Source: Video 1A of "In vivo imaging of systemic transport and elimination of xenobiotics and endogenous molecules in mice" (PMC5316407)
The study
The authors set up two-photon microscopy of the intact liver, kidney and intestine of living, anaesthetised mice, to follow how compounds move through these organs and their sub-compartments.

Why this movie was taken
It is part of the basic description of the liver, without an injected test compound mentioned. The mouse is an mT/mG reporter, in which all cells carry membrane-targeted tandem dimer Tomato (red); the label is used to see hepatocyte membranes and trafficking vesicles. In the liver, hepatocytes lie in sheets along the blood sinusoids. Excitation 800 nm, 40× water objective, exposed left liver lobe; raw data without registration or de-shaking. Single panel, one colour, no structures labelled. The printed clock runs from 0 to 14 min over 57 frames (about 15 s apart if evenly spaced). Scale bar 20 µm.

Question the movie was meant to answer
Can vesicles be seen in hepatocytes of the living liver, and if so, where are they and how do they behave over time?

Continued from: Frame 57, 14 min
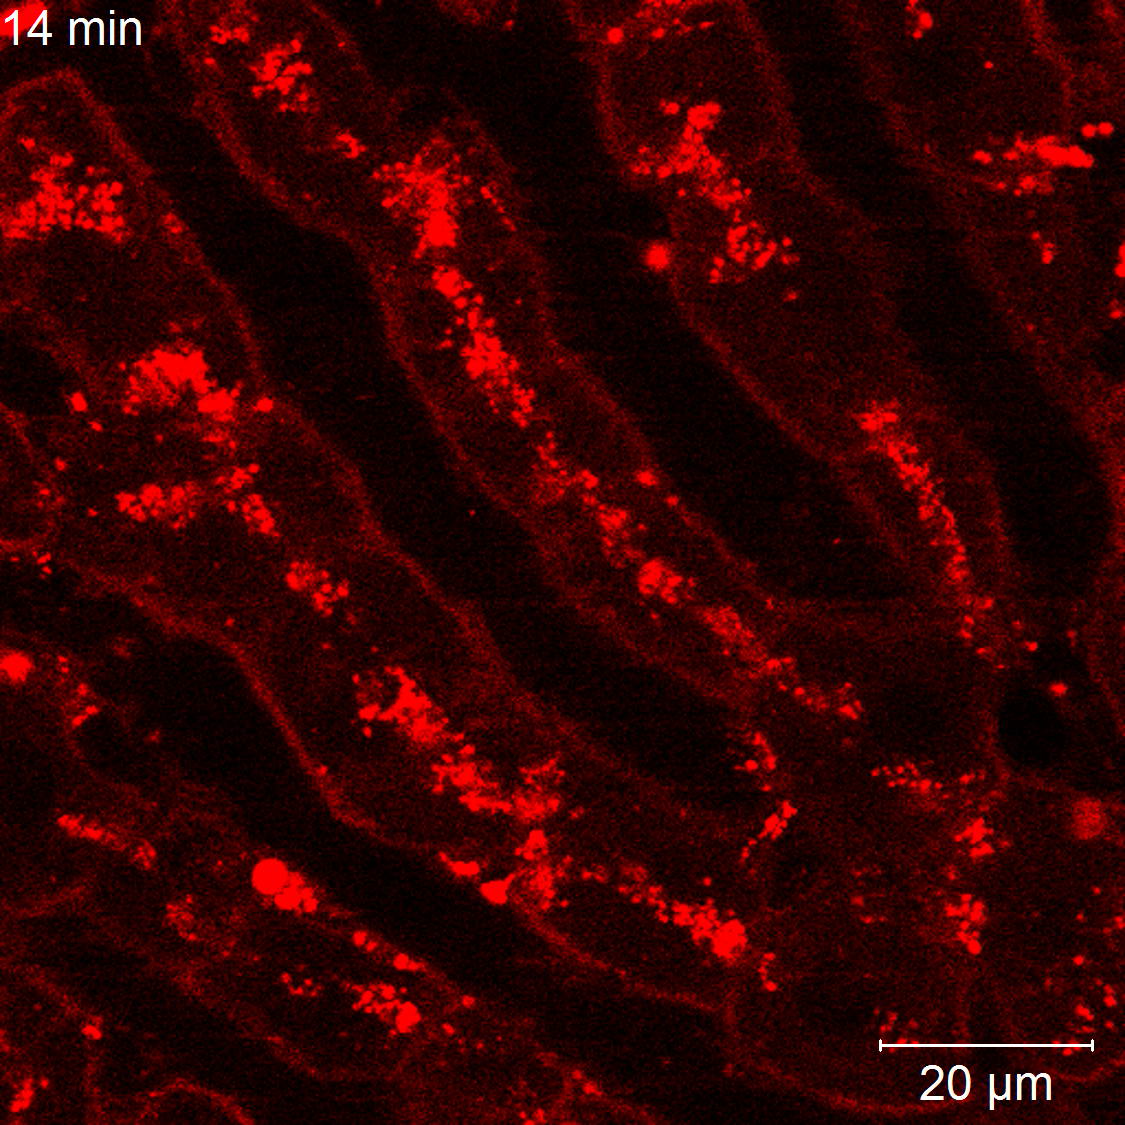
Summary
Hepatocytes take up material from sinusoidal blood and secrete bile into canaliculi between cells; vesicle traffic links these poles. Membrane-targeted tdTomato marks the sinusoidal borders, and bright puncta lie inside the cells. From 0 to 14 min, these puncta stayed in clusters and chains along the plate midlines, as expected for a pericanalicular pool, probably late endosomes and lysosomes. Within the pools, they regrouped over about a micrometre, with no visible stream to either pole.

The tissue rocked through focus, most strongly near 3 min and less afterwards, so sinusoids, cell borders and clusters entered and left the section together. Chains that parted and rejoined fit a branched canalicular network cut at changing depths. By 10–14 min, several chains looked more continuous than at 0–3 min. On the blood side, a round body about 3 µm across was bright at 1 min, lost at 3 min and back at 4 min at the same site, which favours an attached structure moving through focus. From 10 min, a pale body about 8 µm across, probably a leukocyte, crept along the long sinusoid.

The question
Partly answered. Vesicle-like puncta are abundant in the living hepatocytes and concentrate along the plate midlines: early in the movie they cover about 14% of the area 8–10 µm from a sinusoid but only about 2% within 4 µm. Their pericanalicular location is a strong inference, because neither canaliculi nor organelles were marked, and lysosomal autofluorescence probably adds to their signal. The pools persist while their contents regroup: the coarse pattern barely changes over minutes, but the fine pattern is largely lost within about four. From one scan to the next, 58% of puncta have a match within 0.5 µm (8% by chance); after 5 min this falls to 23%. Puncta can thus be matched briefly but not followed for long. Direction and speed of transport, fusion and secretion remain unresolved; lack of visible transport does not show its absence.

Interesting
Bright punctate signal covers about a third more area at 14 min than at the start, rising in every part of the field, and chains look more continuous. Organelles could be gathering along canaliculi as traffic changes under anaesthesia or illumination, or the section may have shifted; in the higher-magnification movie of the same study, such signal declined instead. Confidence in the rise is high, in its cause low. Registered z-stacks with a canalicular marker, at low and high laser exposure, would test this.

Sinusoidal borders lose about a quarter of their signal steadily and without widening, so bleaching is more likely than defocus. The puncta do not fade with them, and in the LysM reporter mouse of the same study puncta emit more broadly than borders, so part of their signal is probably lysosomal autofluorescence. Confidence is moderate. Spectral or lifetime imaging of reporter-negative littermates, plus a lysosomal dye, would separate these sources.

In the sinusoids, the pale body and bright specks move at only a few micrometres per minute or less, while one streak passes within a scan. Crawling or adherent blood cells in a still-perfused vessel would explain both. The round body and the irregular, branched one are probably an adherent platelet or non-parenchymal cells. Confidence is moderate that these are held against flow, low on identity. In vivo labels for F4/80, Ly6G and CD41, with a stellate-cell reporter, could distinguish them.

